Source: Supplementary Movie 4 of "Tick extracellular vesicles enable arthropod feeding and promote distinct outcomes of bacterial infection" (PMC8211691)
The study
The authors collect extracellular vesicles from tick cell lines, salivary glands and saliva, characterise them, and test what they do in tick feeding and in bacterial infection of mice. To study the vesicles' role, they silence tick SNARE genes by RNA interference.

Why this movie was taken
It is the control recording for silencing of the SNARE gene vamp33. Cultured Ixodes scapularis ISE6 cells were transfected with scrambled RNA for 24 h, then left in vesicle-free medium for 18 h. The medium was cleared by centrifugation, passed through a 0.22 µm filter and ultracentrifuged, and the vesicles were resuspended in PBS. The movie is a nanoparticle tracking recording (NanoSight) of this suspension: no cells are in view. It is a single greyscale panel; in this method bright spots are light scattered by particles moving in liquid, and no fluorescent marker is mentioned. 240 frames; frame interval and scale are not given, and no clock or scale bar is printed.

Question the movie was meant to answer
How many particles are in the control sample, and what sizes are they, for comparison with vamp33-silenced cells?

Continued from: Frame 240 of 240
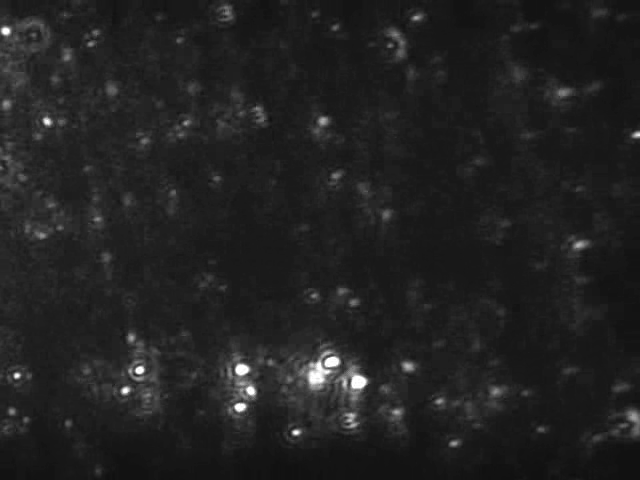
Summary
Control ISE6 cells should have released these vesicles before filming, through multivesicular-body fusion or surface budding. Here the vesicles are isolated in PBS, where water molecules jostle them; smaller ones should diffuse faster, which is how tracking estimates hydrodynamic size. Times are frame numbers, since no interval is given.

About 85 clear scatterers, or roughly 175 with faint ones, are detected per frame (some ring and fringe peaks included), with under 10% change from start to end. Particles move in mixed directions, and some reverse course (frames 77–94). Mean-squared displacement grows almost in proportion to lag, and shared drift is at most a few pixels over 40 frames, so Brownian motion dominates over flow. The bright lower mass resolves into neighbours with a visible gap from about frame 40; spacings changing in opposite senses (94–111) argue against one rigid clump. A lower-left pair overlaps and re-separates (123–180), and another does so by 240, without evidence of membrane fusion. Many particles dim, often for a single frame, and return near the same place with the same pattern. This flicker is local, not field-wide, so fluctuating illumination or interference explains it better than vesicle formation or rupture.

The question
The movie answers this only partly. It shows a well-populated, stable control suspension. Unequal scattering suggests a mixed population, but brighter particles move only slightly more slowly, so brightness cannot give diameters. Size must come from displacement, and the movie gives neither frame interval nor scale; concentration also needs the observed volume and dilution. About half of simple linked tracks last one frame, so lapses and overlaps could bias counts. With the same greyscale thresholds, the vamp33-silenced recording (Supplementary Movie 5) shows about 33 clear scatterers per frame, some 60% fewer, with no clear difference in mobility. That fits reduced release rather than a size change, but the other scrambled control (Movie 6) shows only about 40, so differences between preparations, dilution or camera settings are nearly as large. Replicates normalised to cell number are needed, and I cannot give particles per millilitre or a size distribution.

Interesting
1. Released particles come close or overlap without evidence of fusion (123–180, 223–240). This could mean that free vesicles rarely fuse, but overlap in projection does not prove contact. Confidence is low to moderate. A lipid-mixing assay using two dyes, with a content-mixing assay, would test it.

2. Strong and weak scatterers coexist throughout. They could be small vesicles alongside larger ones, clumps or non-vesicular material; an iflavirus sequence has been found in ISE6 cells (PMC8195936), so virus could co-pellet. Confidence is high for varied scattering and low for its cause. Density gradients, cryo-electron microscopy, vesicle-marker labelling, viral RNA assays and detergent sensitivity (which also affects enveloped viruses) would help.

3. Several bright particles stay near one another in the lower field for most of the movie, yet the steps of the three main ones are uncorrelated and their relative motion is about what independent walkers would show. Association is therefore unlikely; slow diffusion of large neighbours and stronger illumination there are simpler explanations. Confidence is moderate. Diluted sample and size-matched beads would test it further.

